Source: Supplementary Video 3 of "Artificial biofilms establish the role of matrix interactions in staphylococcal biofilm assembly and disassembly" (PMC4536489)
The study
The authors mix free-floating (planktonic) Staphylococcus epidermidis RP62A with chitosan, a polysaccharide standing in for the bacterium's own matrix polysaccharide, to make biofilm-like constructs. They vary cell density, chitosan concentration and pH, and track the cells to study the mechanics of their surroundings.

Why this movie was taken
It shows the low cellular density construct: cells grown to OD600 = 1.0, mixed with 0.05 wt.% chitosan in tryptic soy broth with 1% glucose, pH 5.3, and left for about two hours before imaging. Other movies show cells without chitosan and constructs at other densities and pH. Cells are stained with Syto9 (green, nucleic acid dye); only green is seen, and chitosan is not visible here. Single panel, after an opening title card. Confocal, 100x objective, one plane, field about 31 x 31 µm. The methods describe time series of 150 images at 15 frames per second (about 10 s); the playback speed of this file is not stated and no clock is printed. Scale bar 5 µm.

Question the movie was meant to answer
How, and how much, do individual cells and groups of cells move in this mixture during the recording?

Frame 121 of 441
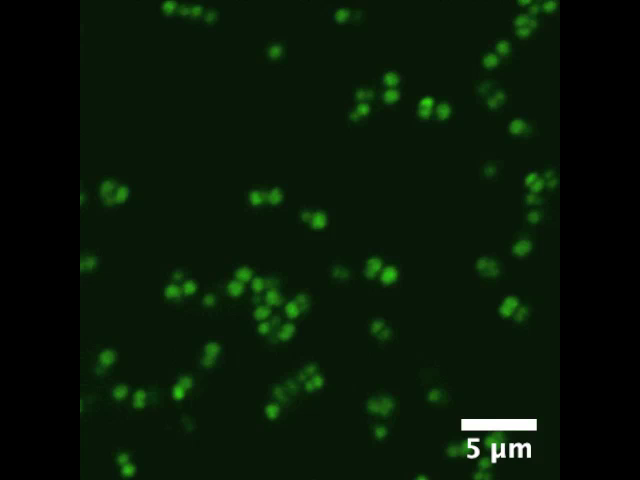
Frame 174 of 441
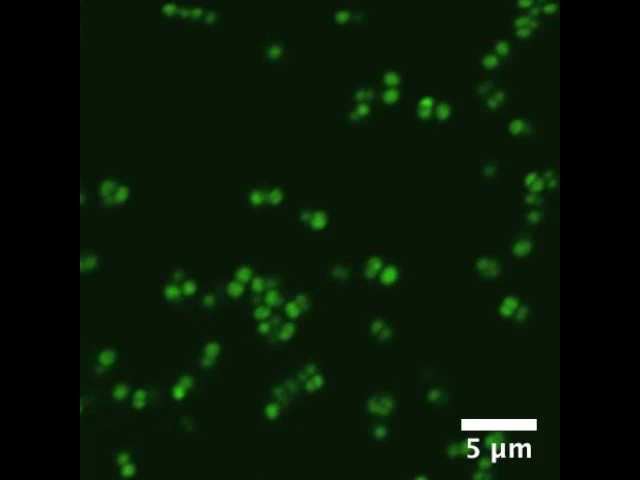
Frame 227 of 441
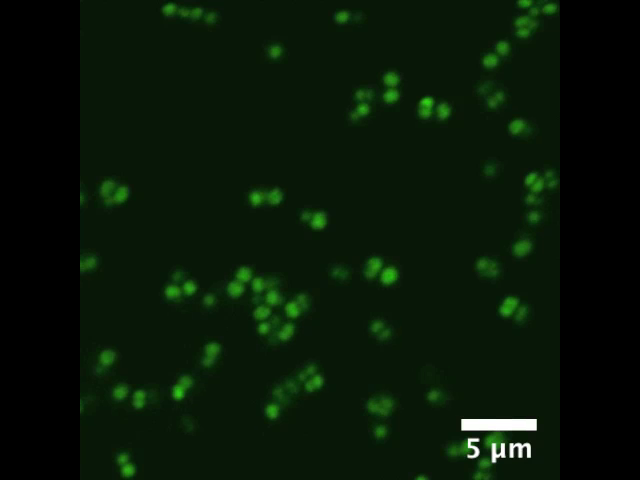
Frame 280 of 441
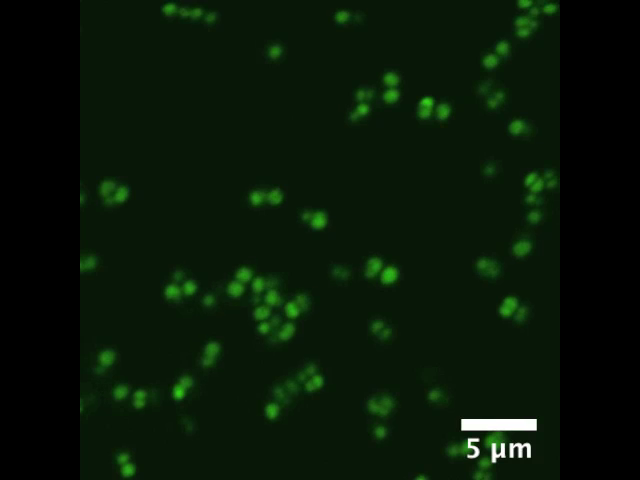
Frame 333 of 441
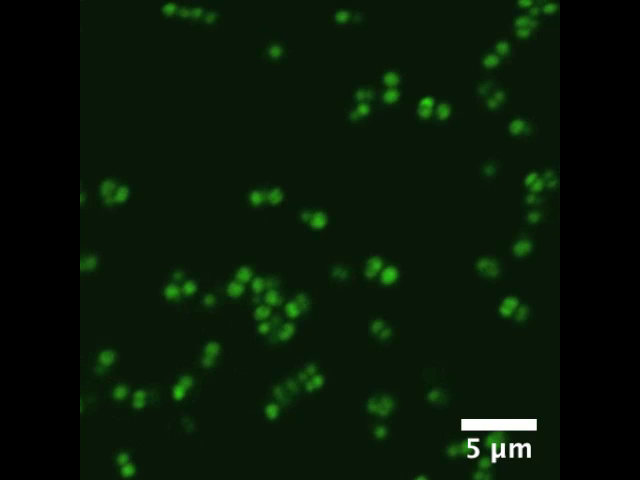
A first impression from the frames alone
The plane holds far more cells than a uniform OD 1 suspension should supply, which points to a settled or collapsed layer. Seen: roughly 80 cocci or half-cocci share one field of about 31 x 31 µm, nearly all near focus. Known: OD600 = 1 for staphylococci is commonly about 10^8 to 10^9 cells per mL, varying with strain and clumping. Inference: a slice about 2 µm thick over this field is only about 2 x 10^-9 mL, so a uniform suspension should show about two cells or fewer. The excess is tens-fold or more. If every cell in a column of about 100 to several hundred µm had settled, this areal density would result. At about 0.05 µm per second, two hours of settling covers a few hundred µm. The arrested plane may therefore be a sediment glued to the coverslip, or a chitosan-cell precipitate that has collapsed, and not a dilute gel spanning the chamber. This bears directly on the network-versus-glass ambiguity left open in the notes. It would also affect any modulus inferred from the motion. An unreported concentration step could also explain it.

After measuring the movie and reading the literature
Bacteria probably sank, crowding the imaged plane
The imaged slice holds tens of times more bacteria than the starting mixture should supply, probably because cells sank during the wait, but no movie shows their height and measured mobility makes sinking look too slow in two of the other samples.

Two tests that would decide the matter cannot be run here: a cell count against height, and an inverted chamber. A third, whether the cells are mobile enough to have sunk in time, came out mixed.

The observation holds. In 5 of 5 frames the field shows about 100 cocci or half-cocci, in 42-44 clumps. The authors measured 5.1e8 cells/mL at OD 1.0, about one cell per 2 µm slice of this field. The excess is 76-93x for that slice, 30-37x for 5 µm, and at least 16x if each clump counts once. Drift and bleaching are negligible.

The cause is inferred. Staphylococci cannot swim and are denser than broth. All four constructs with a known OD are enriched, whether mobile or arrested, and the chitosan-free sample is crowded too, so collapse of a chitosan gel is not required. In Video 5 acid has freed most cells (34 of 47 spots not static), yet three hours later the plane is still enriched. The paper's own densities are 33x and 167x its starting concentrations, and Fig. 2c and 2k draw the cells low in the box, although that box may be taller than the scanned stack. In watery medium two hours of Stokes settling covers 195-436 µm, against 151-187 µm needed.

Against it, the mobility measured in the movies predicts less. Video 2 could have settled 5-28 µm as single cells, or 18-114 µm as four-cell clumps, where 81-174 µm is needed; Video 1 also falls short unless denser at the start and clumped. Those mobilities are underestimates, but they keep an unreported concentration step alive. The paper's high-to-low density ratio, 9.5, also exceeds the 1.9 that cell supply gives. I put settling at 0.6 for this movie.

Glue to the glass is untested. Chitosan films can hold bacteria, and the authors saw immobilised cells at a coverslip but used them as a noise reference. Chitosan state still separates arrested from mobile samples, so the paper's pH conclusion stands. What is qualified is that self-assembly alone creates biofilm-like density.

The figures showing these constructs (1-3, S1, S2) do not state a height. Gravity crowding bacteria at a lower surface is known. New here is only the comparison of supplied with observed density.

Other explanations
Undocumented concentration step: 0.15. For: would explain all samples, including slow Video 2 and Video 1. Against: Methods describe growing, staining and mixing 200 µL of cells with no concentration of construct cells; 'initially dilute'; even suspension would fill the box in Fig. 2k.
Chitosan-cell precipitate that collapsed, as the necessary cause: 0.12. For: stringy chitosan at pH 5.3 (Fig. 3d). Against: 1 of 1 chitosan-free sample is also crowded and mobile Video 2, with stable chitosan, is enriched. It may speed settling here.
Growth during the wait alone: 0.06. TSBG is growth medium; a 30x rise needs five doublings in about 2 h (arithmetic). One or two doublings could contribute.
Field choice, clumping, half-cell counting alone: 0.04. Clump count still gives at least 16x. Fields may have been picked for being rich.
Other or mixed: 0.03.
Glued to the coverslip (an extra claim about mechanics, not a source of cells): 0.2. For: pre-made chitosan films hold E. coli on glass; the authors saw immobilised cells at the coverslip of an arrested sample. Against: they used those as a noise reference; 34 of 47 spots in the acid-treated Video 5 are not static. Untested for this movie.

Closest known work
PMC4536489 (source, opened): same sample; holds the densities and rendering but does not compare them or mention settling.
Nearest other paper, PMC10383686 (opened in passages): gravity concentrates E. coli at the lower surface. Same principle; differs in organism, flow, no polymer or rheology.
PMC6703423 (opened): pre-made chitosan films on glass hold E. coli. Bears on the glue rival only.
PMC6164843 (opened): dissolved chitosan aggregates E. coli at low, not high, dose. Same clumping trend; no height profile.
PMC3399816 (not opened, abstract only): S. aureus planktonic aggregates.
Left as new: only the comparison of measured with supplied density in this system, and its bearing on the claimed biofilm-like density.

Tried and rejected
Settling predicted from measured mobility: fell short in Video 2 for every setting using single-cell weight and for most with clump weight, and in Video 1 unless the start was OD 1.4 and cells sank as clumps; probability lowered. Static cells as a marker of the glass: 13 of 47 (Video 5) and 73 of 328 (Video 1) hold still, but may be the flocs the authors acknowledge. Brightness of static and moving cells was similar, so no depth cue. Video 1 cannot give an enrichment (OD not stated). The 'chitosan collapse is required' part of the first reading was rejected. Spread without gravity (33-80 µm in 3 h for D 0.05-0.3) assumes free diffusion throughout; with the pooled Video 5 value (0.04-0.09) it is near the low end, still well above a slice.

